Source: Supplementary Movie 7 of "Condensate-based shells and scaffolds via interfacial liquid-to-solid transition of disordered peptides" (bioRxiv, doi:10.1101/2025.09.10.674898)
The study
The authors use CT45, a synthetic, disordered 45-amino-acid peptide from the C-terminus of a tick salivary glycine-rich protein, and test how it behaves where polar and less polar liquids meet. There are no cells in the experiment.

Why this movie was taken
It follows the peptide in acetone and water, which are miscible, while the liquid evaporates slowly, with dextran added as a guest molecule. 10 µL of aqueous solution (55 µM CT45, unlabelled:TAMRA-labelled 10:1; 300 mM Na2HPO4; 5 mM dextran, unlabelled:AF647-labelled 1000:1) was mixed once by pipetting into 90 µL acetone in a PVA-coated PDMS well under a cover glass. Three panels: bright-field (left), TAMRA-CT, the labelled peptide (middle, red), and AF647-DEX, the labelled dextran (right, magenta). The printed clock (h:min) runs from 00:00 to 03:00. Scale bar 100 µm. The frame interval is not stated.

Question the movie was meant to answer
How do the appearance of the mixture and the distributions of peptide and dextran change, if at all, during drying, and how do the two distributions compare?

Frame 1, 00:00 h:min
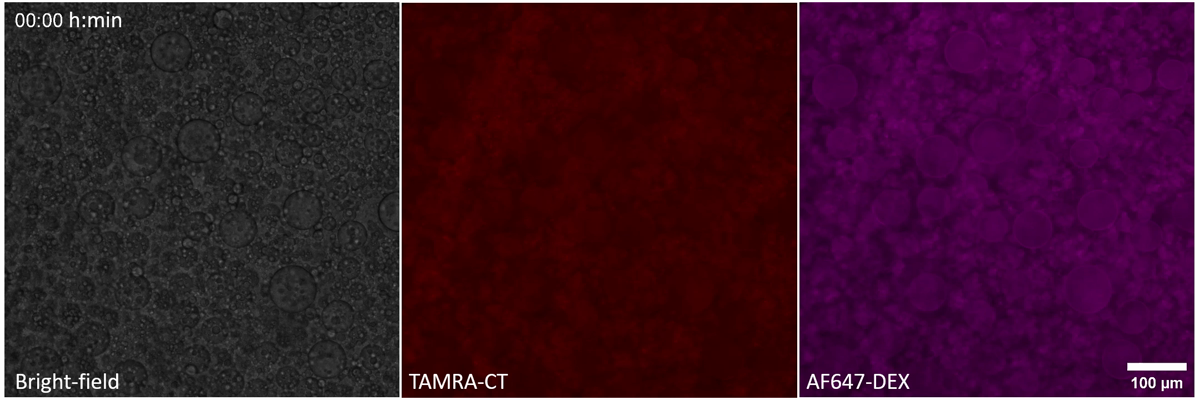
CT45 is a disordered, glycine-rich peptide with no cell around it, so its behaviour here depends on its interactions with water, acetone, salt and dextran. In drying salt solution the 45-residue C-terminal fragment of a tick glycine-rich protein condenses readily within minutes (PMC11794139). Acetone and water normally mix freely, but phosphate and dextran both strongly prefer water. Adding the aqueous solution to nine volumes of acetone can therefore salt out a water-rich phase, probably what forms the droplets here. As the liquid evaporates, acetone should leave faster than water, shifting the solvent balance and concentrating the solutes. The experiment asks whether the peptide then stays dispersed, gathers at interfaces or condenses, and whether dextran, the guest molecule, goes with it.

At the start the mixture is already a crowded emulsion: bright-field shows round droplets from a few micrometres to about 80 µm across, many of the larger ones with smaller bodies in or over them. Dextran marks the large droplets as discs slightly brighter than their surroundings, which supports their being water-rich, and several already carry a thin dextran rim. CT45 gives a weak, diffuse, faintly mottled signal, without clear rims or bright condensates. Any enrichment is thus slight or hidden by out-of-focus light from stacked droplets. The two molecules share the field, but only dextran clearly marks the droplets.

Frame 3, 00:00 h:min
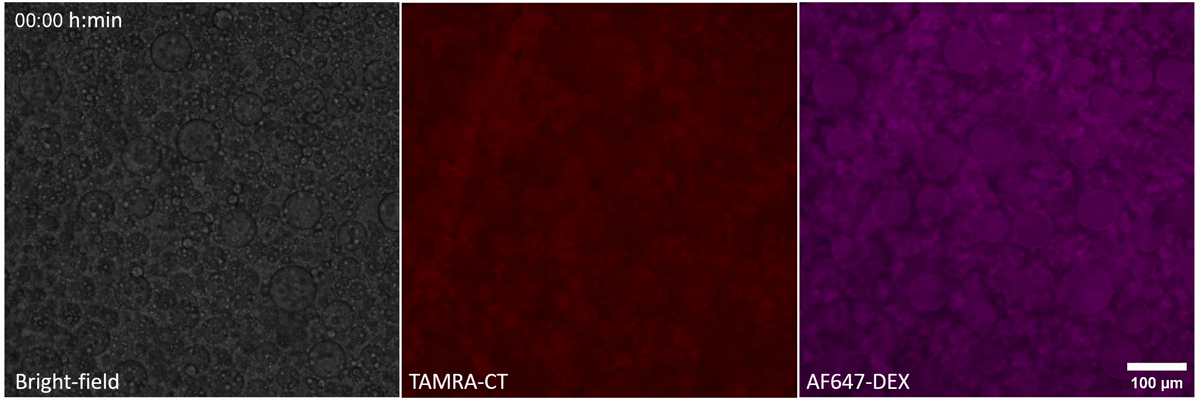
No new state of the emulsion is recorded here: the clock has not advanced and the same exposure is still on screen, since images were taken about two minutes apart. The unchanged droplets therefore say nothing about stability, fusion or drainage.

The held image does make the starting distributions clearer. Dextran fills the large droplets as discs and already edges several with a thin rim, so some of it may sit at or near their surfaces, although refraction at a curved edge could contribute. The patches between the discs are often just as bright, probably smaller dextran-containing droplets stacked out of focus, so disc brightness alone does not measure how strongly dextran partitions. CT45 remains weak and diffuse with no clear rim, so any gathering of the peptide is still undetected.

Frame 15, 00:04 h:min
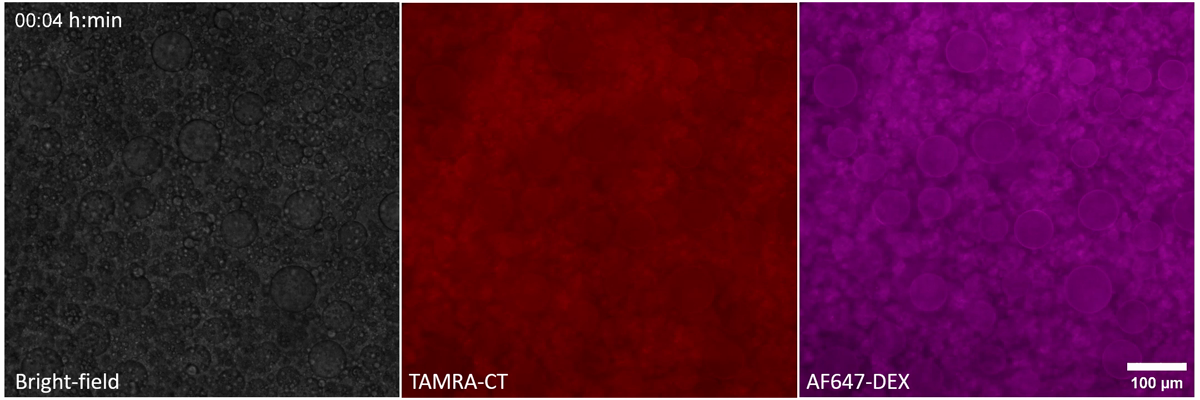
The fresh emulsion is still settling internally while its large droplets keep their sizes and neighbours without merging. Dark bodies inside several of them at the start fade within two to four minutes, having dissolved, fused or left focus, so droplet contents rearrange while outlines persist.

Dextran's thin rims, present on several large droplets from the start, remain and become easier to see as their interiors lose some of their advantage over the surroundings, from roughly a tenth brighter to a few per cent. Dextran is therefore probably gathering at or just inside the droplet surface, although refraction at a curved edge could add to the rim, and it does not simply fill these droplets evenly.

CT45 also brightens across the field but stays diffuse, with at most a trace of rim; most of the large droplets look slightly dimmer in it, so any peptide at their surfaces is barely resolved. The parallel rise of both molecules, by about 30–40%, could reflect solute concentration, dense droplets settling into focus, or changed dye or imaging conditions.

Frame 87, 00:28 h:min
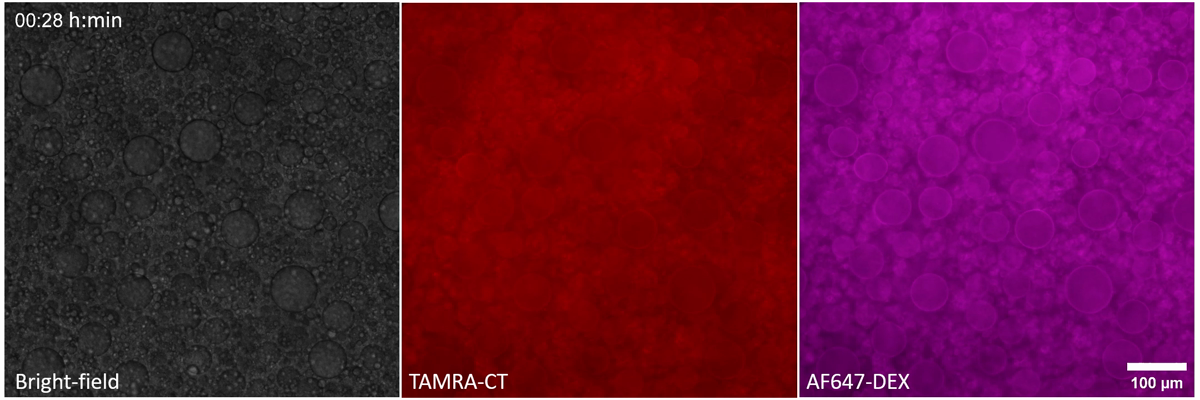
The large droplets persist through 24 minutes of drying, holding their sizes and neighbours with no clear merging among those I can follow. That favours surfaces that resist fusion, perhaps through an adsorbed peptide or dextran layer, although crowding and slow drainage could also do this and there is no peptide-free comparison here.

From about 00:14 CT45 faintly outlines several large droplets with thin rims around slightly dimmer interiors, at the same droplets that dextran rims several times more strongly. Both molecules may be modestly enriched at the interface, though edge refraction could contribute to both. In the paper's Supplementary Movie 6, of rapidly evaporating acetone and CT45 solution, the peptide rings droplets far more brightly, so it can gather at this kind of boundary.

CT45's overall brightening comes mostly in the first 8–12 minutes and then slows. Steady concentration by evaporation should not level off so soon, so droplets settling or solutes redistributing probably contribute. Bright-field outlines also sharpen, consistent with settling into focus or a growing optical difference between the phases. No bright peptide condensate has appeared.

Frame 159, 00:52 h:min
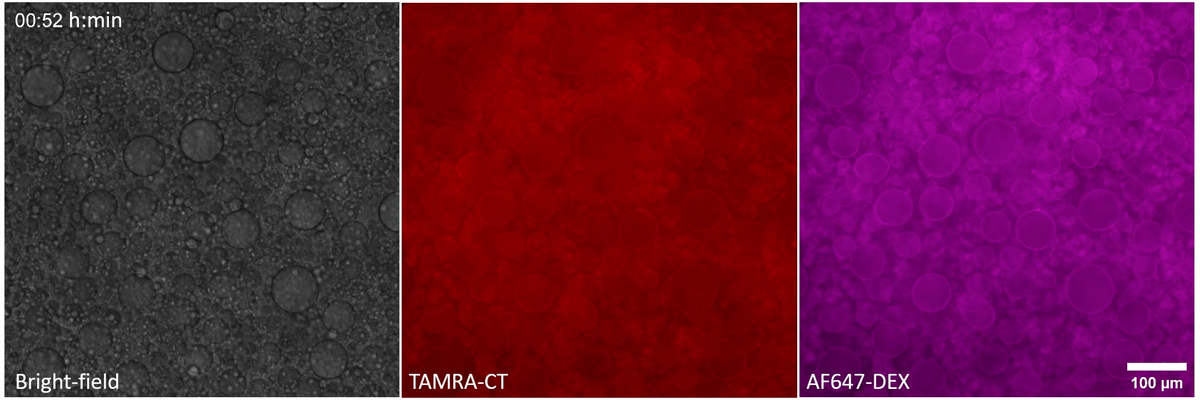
The emulsion remains stable against fusion through another 24 minutes of drying, but its large droplets have begun to swell. All seven I can measure widen, by about 2% on average (69.5 to 71 µm), while keeping their neighbours, with no clear fusion even between touching droplets. None shrinks, so this is not large droplets growing at each other's expense. They may be taking up solvent as the surrounding composition changes, feeding on the smaller droplets, or flattening as the liquid layer thins. A surface layer remains a plausible reason for the lack of fusion, but it is not proven here.

Bright-field gradually lightens, most noticeably inside large droplets. This could mean less scattering from fine droplets above or below the focal plane, or a slow change in refractive index as acetone leaves.

CT45 has almost stopped brightening and stays diffuse, with only faint rims, while dextran still outlines the same droplets more clearly and is slightly dimmer overall. The plateau further weakens simple evaporative concentration as the cause of the early rise. Neither molecule has condensed or visibly separated from the other.

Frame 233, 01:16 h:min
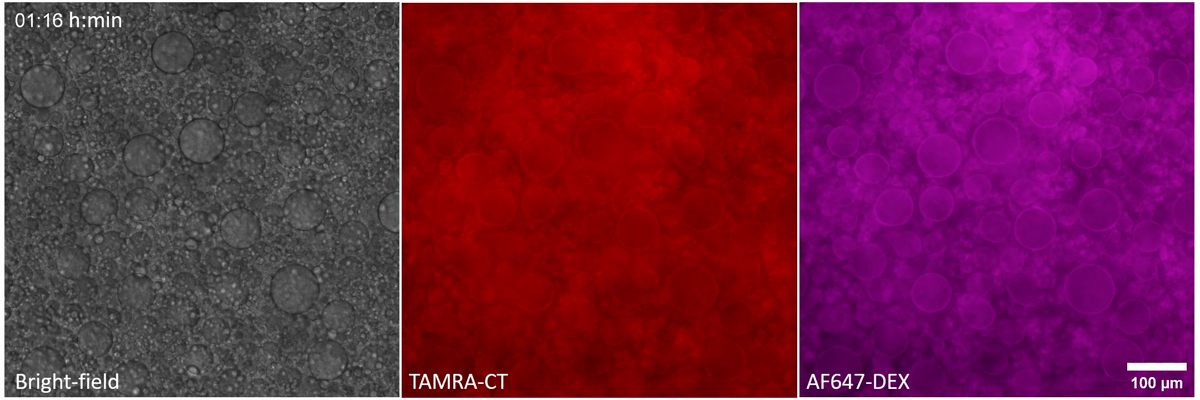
CT45 begins to brighten again after its pause, and its distribution becomes patchier, with brighter regions and darker gaps that broadly resemble dextran's. The rise is slow at first and clearest in the last few minutes. The earlier plateau was therefore only a pause, and it is weaker evidence against evaporative concentration than I suggested. Solvent loss may now be concentrating the peptide among the droplets, but settling or a changing optical path could also contribute.

Dextran's contrast also grows without an overall rise: patches between the large droplets brighten in places while gaps elsewhere darken. Both molecules thus seem to follow the same crowded, probably water-rich, small droplets, with peptide rims still fainter than dextran's.

The large droplets keep their neighbours without visible fusion and go on swelling, by another 3% or so in diameter, to about 73 µm on average. Bright-field continues to lighten and the small droplets look more distinct, so the emulsion is changing in droplet volume and optics before its large-scale arrangement does. No peptide condensate is visible.

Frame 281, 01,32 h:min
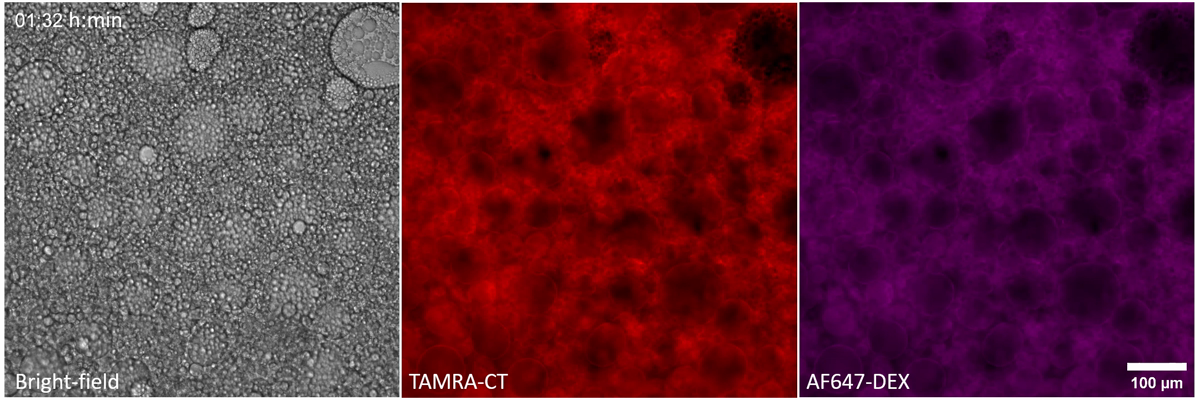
The long-stable emulsion now reorganises within minutes: solute-poor compartments open up and crowd CT45 and dextran into the material between them. From 01:18 a round body comes into view and expands to over 100 µm, dark in both labels, with small droplets on or in it. It could be a vapour bubble or an acetone-rich liquid pocket.

The slow swelling of the large droplets then speeds up, reaching about 79 µm on average by 01:26, and by 01:24–01:26 both CT45 and dextran rim them more clearly. By 01:28 dark patches spread off-centre inside them, and by 01:32 their interiors are the dimmest places, so solute-poor liquid or gas is probably replacing or displacing their contents. My reading of these droplets as dextran-filled and water-rich is now doubtful; out-of-focus droplets may have supplied much of their brightness.

Both labels brighten to a peak around 01:20–01:24 and then fade. Dextran falls much further, to about half its level at 01:16, whereas CT45 ends only modestly dimmer and becomes grainier between the voids; their patterns still match. Bright-field lightens sharply as small droplets become distinct, so changed optics, dye response or bleaching may explain the unequal fading.

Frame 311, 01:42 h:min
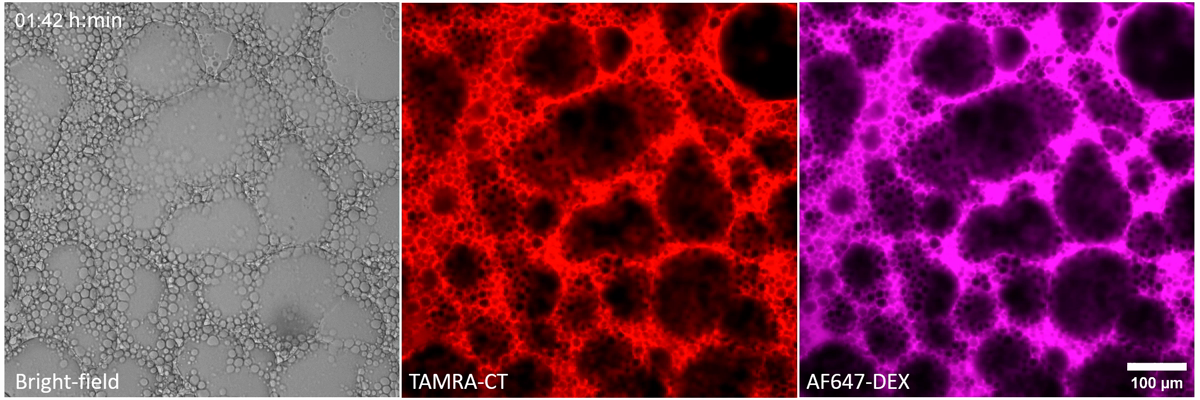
The emulsion is coarsening into a foam-like structure: solute-poor droplets merge while CT45 and dextran share a continuous network between them. From about 01:36, dark compartments with packed small droplets around them enlarge and join; the central one, under 100 µm across at 01:32, becomes a lobed body over 200 µm long, and the neighbours below it join too. Their slow rounding suggests that crowding or a viscous network resists flow.

Small droplets also become larger and partly polygonal, with dark interiors and labelled walls. This corrects my early picture of water-rich, dextran-filled droplets: the solute-holding phase, probably water-rich, now surrounds droplets that are probably acetone-rich. Whether the phases inverted or scattering hid this arrangement earlier is unresolved.

Both labels brighten steeply in the network after 01:34–01:36, reversing dextran's dimming, while compartment interiors darken. Solvent loss and drainage could concentrate them, but bright-field clears simultaneously, so reduced scattering probably contributes. CT45 and dextran remain together at this scale; near-saturated signal prevents comparing their enrichment. Any stabilising surface layer no longer prevents fusion.

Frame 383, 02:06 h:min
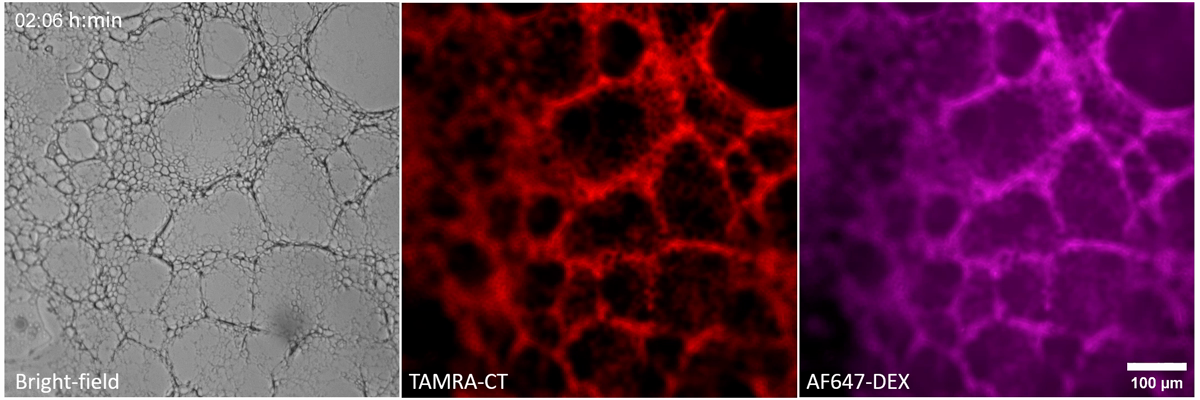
The foam stops flowing and sets into a fixed network: its compartments finish rearranging by about 01:50, then keep their shapes and junctions through 02:06. Such an abrupt arrest, with angular walls instead of rounding droplets, suggests that solvent loss has left the material between compartments too viscous, gelled or dry to flow. The walls turn from bright to dark in bright-field between 01:44 and 01:48 as both labels blur, so the layer is probably collapsing out of focus, and darker walls need not be thinner ones.

A droplet-free pool at the lower left margin holds dextran about as brightly as nearby walls but CT45 more weakly at 01:46; both signals leave it by 01:52, so its liquid drained, dried or spread. Both labels also dim in the walls, most strongly on that side, dextran more than CT45.

From 01:50 the two diverge more widely: a dextran haze fills compartment interiors away from that margin, even the large round one, while CT45 leaves them dark. Meanwhile dextran's wall excess over the interiors falls by about a quarter and CT45's hardly changes. Dextran may be spreading from the walls as a film, though out-of-focus light or rising background could contribute, so separation is possible but not established.

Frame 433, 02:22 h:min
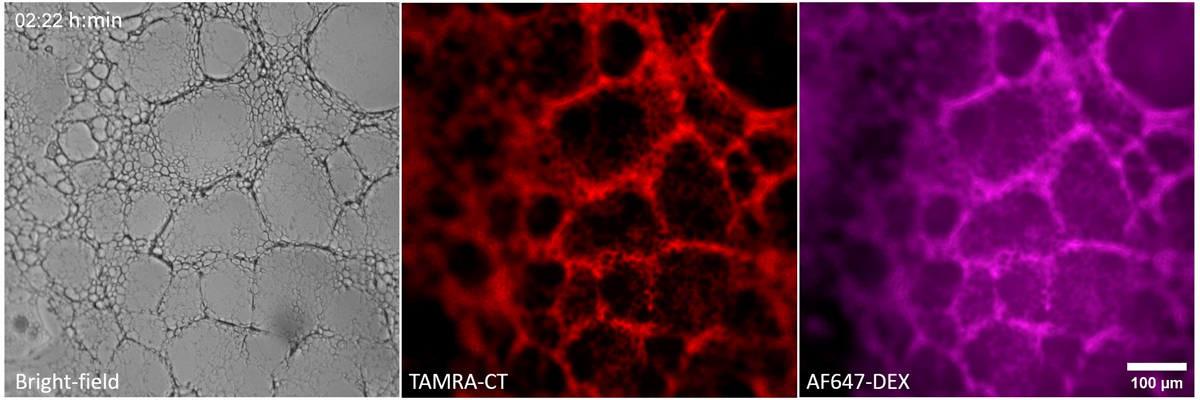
The arrested network stays locked: walls, junctions and compartments keep their shapes for another 16 minutes, with no fusion or rounding. This supports a gelled or nearly dry scaffold, since a fluid foam would probably have kept coarsening.

Only the labels change, and slowly. Dextran rises most inside compartments, by roughly 15–25% in the better-lit part of the field including the large round one, and by about 5% in the walls, levelling off by about 02:18. Its excess in the walls over the interiors now stays nearly constant, so this part of the rise looks like a smooth haze laid over both, from dye emission, background or out-of-focus light, more than further leakage from the walls. The walls and interiors at the lower left margin do not gain it, so it is not a uniform camera background.

CT45 stays concentrated in the same walls. In the lower central compartments, both labels resolve into finer grains and a beaded thin wall, probably as drying brings the layer flatter or closer to focus. Faint CT45 speckle also shows inside several compartments, so peptide is sparse there, not excluded. The two molecules still share the scaffold, and true separation remains unproven.

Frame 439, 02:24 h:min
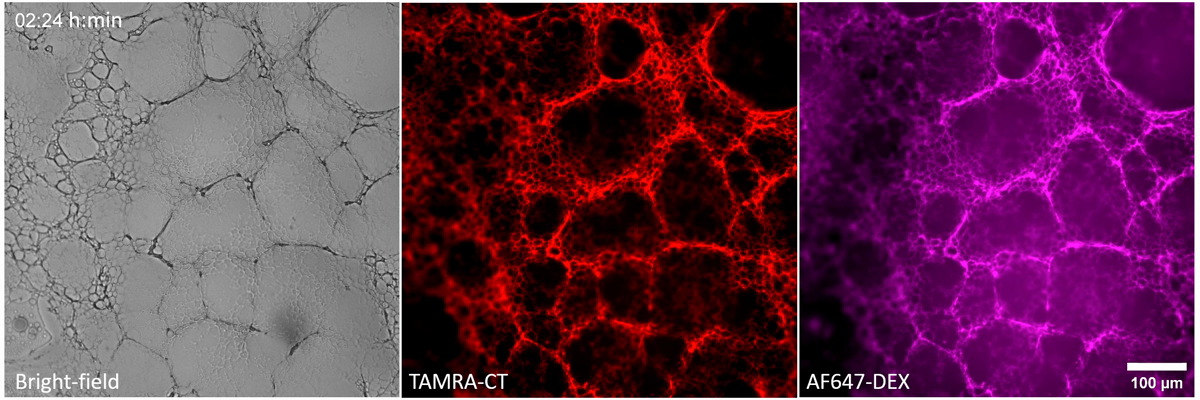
The arrested scaffold does not remodel here; a sudden focus shift reveals its finer architecture. Walls, junctions and compartments keep their places, while both labels sharpen together and bright-field contrast drops, a combination that points to focus, not chemistry.

The broad bands between large compartments prove to be honeycombs of small cells, mostly about 13–20 µm across, with CT45 and dextran lining the same thin walls. The peptide-and-dextran phase therefore probably dried or gelled around droplets that had resisted merging, preserving a two-scale foam. At this resolution the guest still follows the peptide, but not in constant proportion: toward the left margin CT45 walls stay distinct where dextran is weak.

As the walls sharpen, CT45 grains inside the lower compartments soften, so they probably lie at another depth, perhaps as a film on one surface. Dextran's smooth interior haze persists, even in the large round compartment, so wall blur alone is a weaker explanation, although out-of-focus material or background remains possible.

Refocusing restores part of the CT45 wall signal lost after 01:46 but little of dextran's, so defocus explains part of the peptide's apparent loss and less of the guest's.

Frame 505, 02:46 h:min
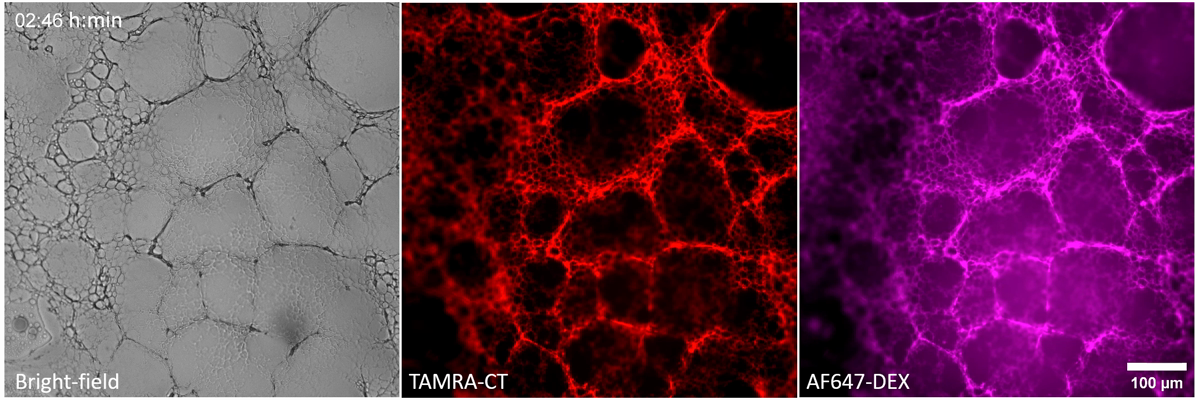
The scaffold is now effectively permanent: walls, junctions and even the small cells of the honeycomb bands keep their positions for another 22 minutes, with no visible rupture, fusion or shrinkage. Thin liquid films would probably have drained or popped over this time, so the walls are best read as gelled or dried material, although remaining solvent cannot be ruled out.

CT45 and dextran continue to line the same walls, and neither visibly leaves them. Dextran's haze rises only slightly in the central compartments, in step with the walls, and fades a little in the large round one, while CT45 interiors stay dark or sparsely speckled. Such small changes without any change in structure are explained more simply by slowly changing dye emission, illumination or background than by dextran migrating through a set network. The bright-field walls darken slightly while the fluorescent walls stay about as sharp, so this may be slight focus drift or continued drying. The guest thus stays in the peptide's walls, weakly toward the left margin, but without a peptide-free control CT45 cannot be credited with building or trapping it.

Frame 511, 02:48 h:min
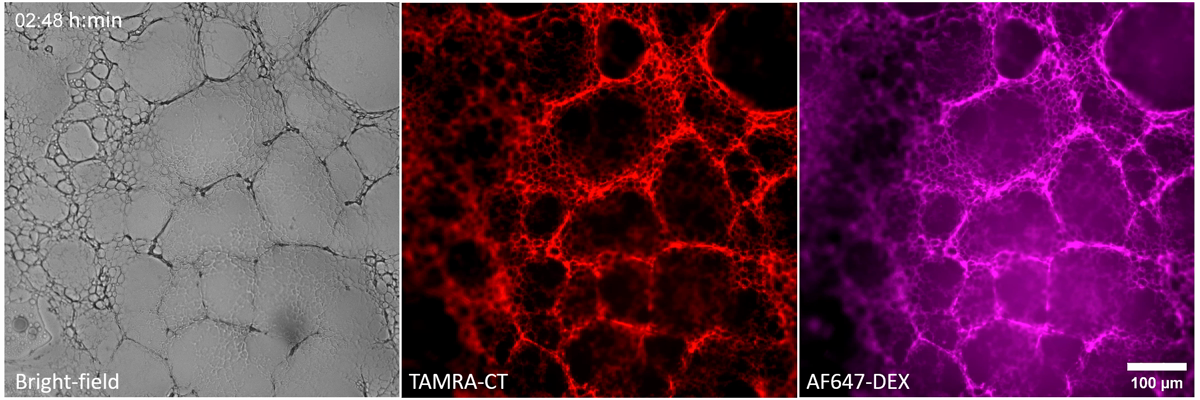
The scaffold does not change detectably in these two minutes: CT45 and dextran still line the same walls, and every junction and small honeycomb cell I can follow stays in place, as expected for gelled or dried material.

The only difference is a slight dimming of all three views together, about 1% in bright-field and CT45 and 2–3% in dextran, with no change in wall sharpness or contrast. A shift shared by transmitted light and both labels points to illumination or recording, not to dextran leaving or moving within the walls.

Dextran's haze inside the compartments persists, dimmed in the same small proportion, and CT45 remains sparse there, so the difference between the two labels is unchanged and still unexplained.

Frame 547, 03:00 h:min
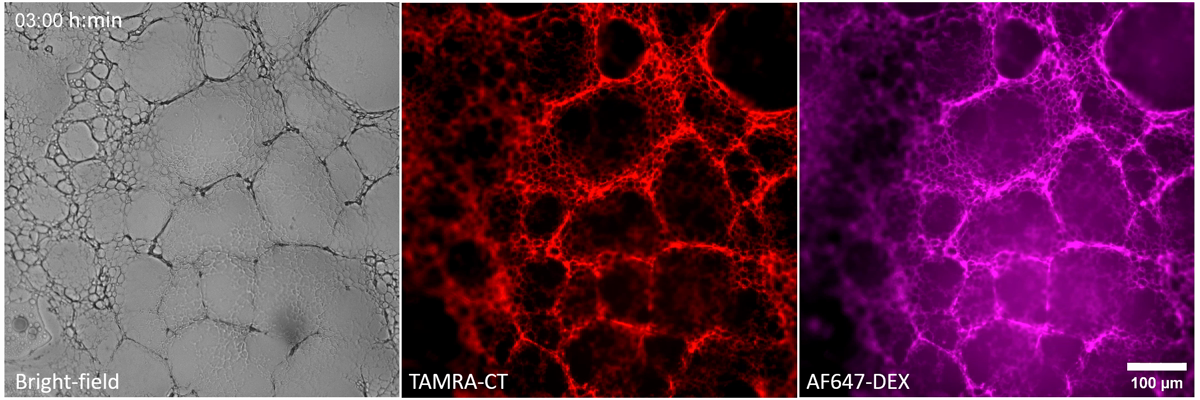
The dried or gelled scaffold ends the recording unchanged: over these last 12 minutes the walls, junctions and small honeycomb cells keep their places, and CT45 and dextran still line the same walls. Both labels dim by a per cent or two overall, dextran's haze no longer rises, and CT45 stays sparse inside compartments, so nothing suggests the guest is now escaping from the set material. The network has held its shape for over an hour since flow stopped near 01:50, which a draining liquid foam would be unlikely to do.

Across the movie, then, drying took an emulsion that swelled slowly without fusing through a brief burst of growth and merging into a fixed, two-scale foam. CT45 and dextran broadly shared one phase and ended in the same walls. They differed in dextran's interior haze, in its stronger loss toward the left margin, and in the drop of its wall excess as flow stopped. Solvent loss probably concentrated both until that phase stopped flowing. Whether CT45 stabilises the droplets or holds the dextran remains open, since salt and dextran alone might give a similar pattern.

